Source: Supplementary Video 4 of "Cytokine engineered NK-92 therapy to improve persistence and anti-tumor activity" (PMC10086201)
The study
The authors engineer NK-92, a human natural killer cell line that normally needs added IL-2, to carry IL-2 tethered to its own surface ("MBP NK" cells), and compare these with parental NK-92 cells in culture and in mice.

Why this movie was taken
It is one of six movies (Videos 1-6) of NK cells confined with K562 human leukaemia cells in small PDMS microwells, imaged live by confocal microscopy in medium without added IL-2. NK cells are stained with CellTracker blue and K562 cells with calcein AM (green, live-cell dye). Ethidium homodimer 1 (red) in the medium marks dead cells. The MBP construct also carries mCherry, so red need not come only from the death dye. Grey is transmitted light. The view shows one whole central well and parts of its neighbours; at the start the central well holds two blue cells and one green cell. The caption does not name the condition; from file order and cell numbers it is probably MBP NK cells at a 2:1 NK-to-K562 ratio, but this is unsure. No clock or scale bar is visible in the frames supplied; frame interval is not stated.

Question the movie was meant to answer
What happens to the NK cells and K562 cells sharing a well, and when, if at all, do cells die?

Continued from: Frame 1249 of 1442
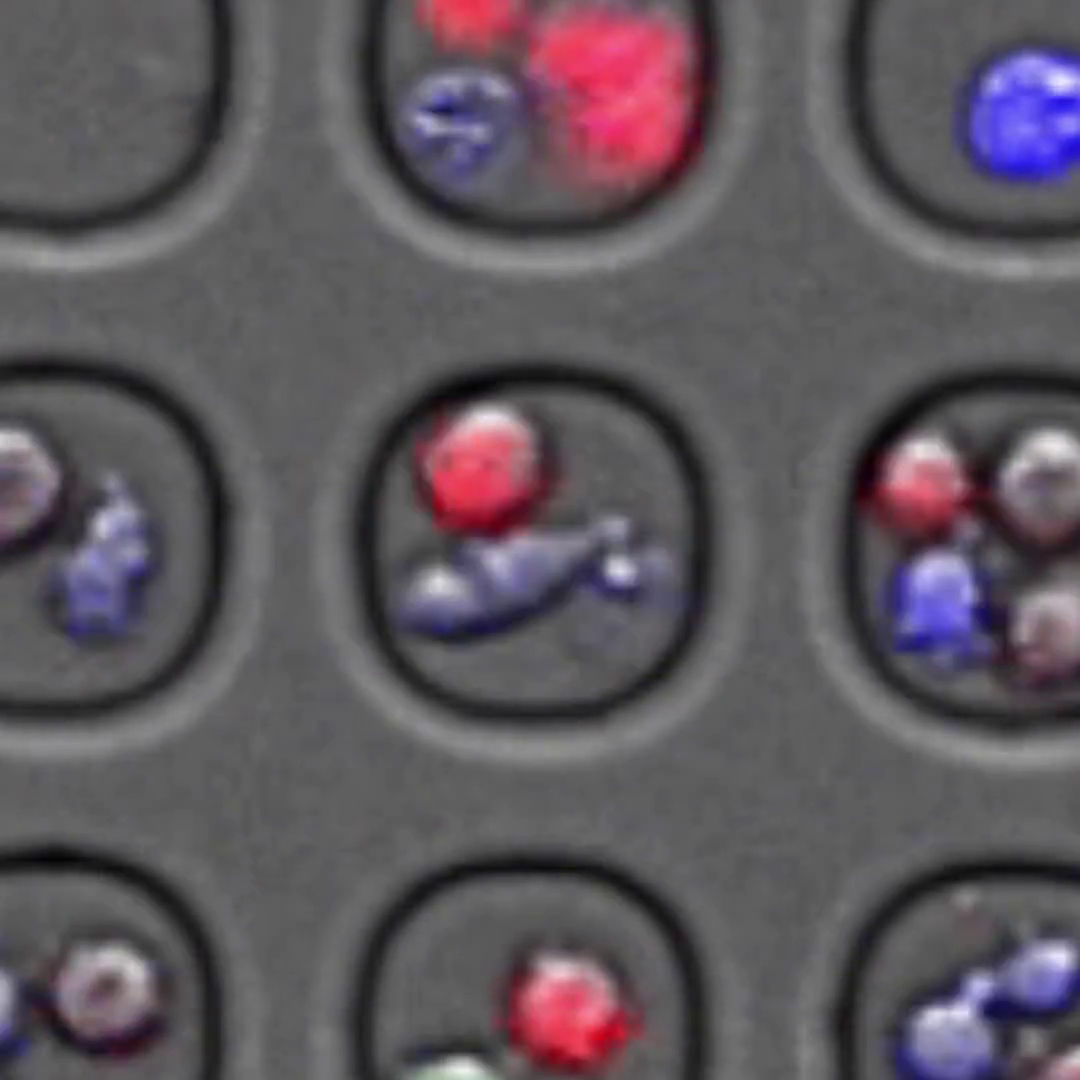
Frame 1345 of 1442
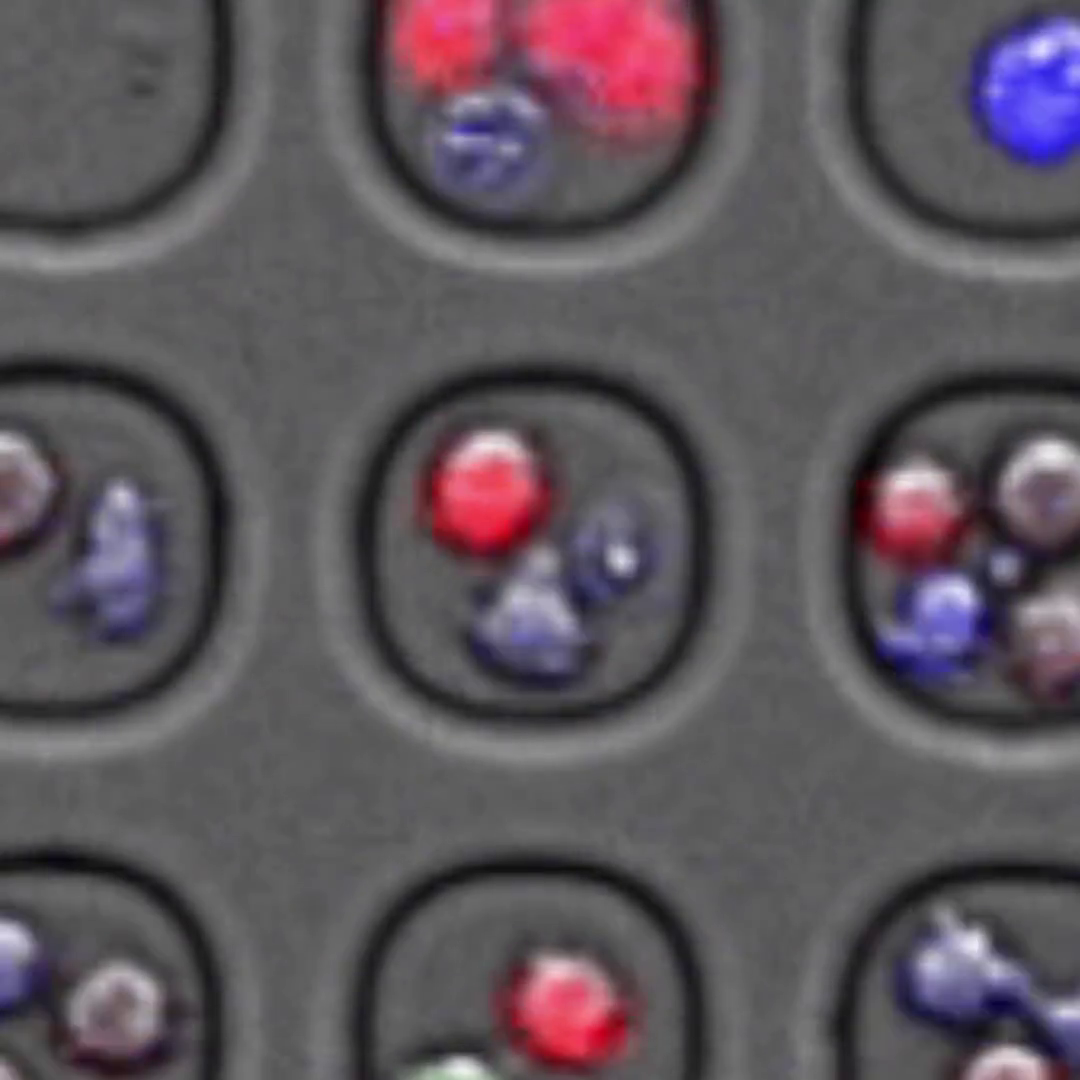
The larger central NK cell has ended its crawl by contracting rather than travelling on. Its stretched body pulled in at once to a compact mass trailing a thin stalk toward its failing partner, and the stalk shortened more slowly. The cell next widened and became triangular, its narrow tip pointing up between its partner and the dead K562 cell. Myosin-driven rear contraction and renewed actin protrusion probably explain this, and the cell keeps dim CellTracker without clear red signal. It has moved off the dead target, so the last flank contact was passing.

With its partner out of the way, the smaller NK cell shows as a pale, rounded ghost with one bright spot well inside its outline. This favours condensed contents within a swollen cell over a core sitting beside a bleb. Ethidium is still not evident.

In adjacent wells, NK cells keep stretching and making knobs. A barely visible K562 cell at the edge of the well below still has faint calcein, so target death is probably not universal.

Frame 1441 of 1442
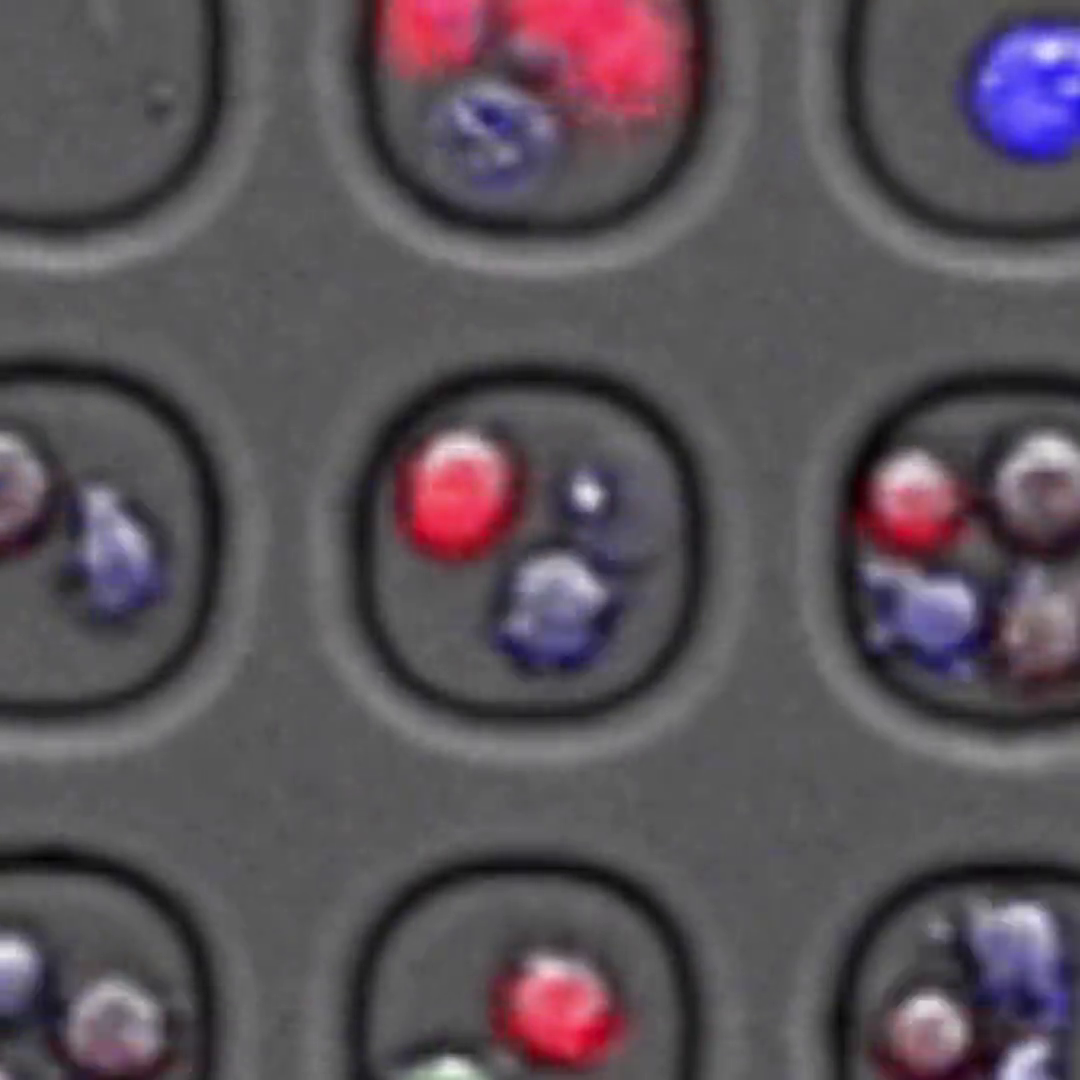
The surviving NK cells are still remodelling as the recording ends, which shows continuing cytoskeletal activity but no new visible attack. The larger central NK cell withdrew its narrow tip, rounded up, then put out short bumps and points while settling against its failing partner. Cycles of actin protrusion and myosin contraction probably drive this. In the adjacent wells, one NK cell compacted and then sent ragged projections toward the wall, and another shortened into a tapered body. The ragged one, which had long stayed the most brightly labelled, is now losing CellTracker, so decline there cannot be excluded.

The smaller central NK cell has not recovered: its envelope is fainter, and the bright spot again lies at its edge, so its place within the cell remains unsettled. It shows no clear ethidium, leaving membrane failure unproven.

The dead K562 cell remains strongly ethidium-stained and has moved closer to the wall. In this well, then, the target died long after sustained NK contact, one NK cell deteriorated and the other persisted. Delayed killing is plausible but unproven, and IL-2 support cannot be judged without knowing which condition this is.

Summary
NK-92 cells crawl by actin protrusion and contraction, touch K562 targets, and can kill them with perforin and granzymes, which are not labelled here. In the central well the larger NK cell searched from frame 25, touched the K562 cell broadly at 121 and lay over it by 145. The smaller NK cell joined by 241 to 313, and the target was released by 457. Its calcein dimmed during contact and then recovered, so I do not read that loss as lysis. A pale bleb appeared at 649. Body and bleb lost calcein together between 673 and 697, and ethidium then built up to strong staining by 1441. Most visible K562 cells in neighbouring wells also died or lost calcein between about 337 and 793, some after NK contact. The smaller central NK cell began to fade by 817 and was a pale ghost from about 913. The larger one lost more than half its CellTracker but kept remodelling to the end, as did several neighbours. The recording holds 61 distinct images, each shown for 24 frames, so every onset is known only to within one image; real times are not given.

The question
The movie answers it partly. What happened is fairly clear: both NK cells contacted the target (121 to 433), and it blebbed (649), lost membrane integrity (673 to 697) and became strongly ethidium-positive. One NK cell deteriorated from about 817 without clear ethidium, so its death is probable but unproven. The other survived. The cause is not settled. No NK cell visibly gripped the target as it ruptured. In an earlier study lymphoid tumour cells in sealed PDMS wells sometimes swelled and died, and long-term survival was poor (PMC2980494), so spontaneous or light-induced death remains possible. Against inevitable death, most K562 cells in Videos 1 to 3 of the same paper keep calcein to the end, while nearly all lose it in Videos 4 to 6. That split probably follows the NK condition, but imaging settings differ too and no label says which set is which. Delayed NK killing is plausible; the benefit of tethered IL-2 cannot be judged here.

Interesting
Calcein in the central K562 cell fell during NK contact and returned by 457. The cell was blurred and displaced while dim, and crisp once released, so it was probably lifted out of focus; a small hit with repair is less likely. My confidence is moderate. Z-stacks with a calcium or perforin-pore reporter would separate these.

Three K562 cells, in the central well, the well below and the well beside it, each carried a calcein-filled bleb and then lost bleb and body dye together. The same sequence occurs in Videos 5 and 6. In other work about half of slowly dying NK targets blebbed (PMC2980494), and Fas ligand can kill slowly over several brief contacts (PMC5216932). Delayed death-receptor or granzyme signalling would fit, as would necrotic swelling without NK help. Caspase and granzyme reporters, perforin-blocked NK cells and target-only wells would test it.

Dead K562 cells differ in ethidium: some are intensely stained at 1441, others only faintly tinted long after losing calcein. This could reflect different death routes, degraded DNA, or simply focus. My confidence is low. Z-stacks with annexin V, a caspase reporter and a nuclear label would help.

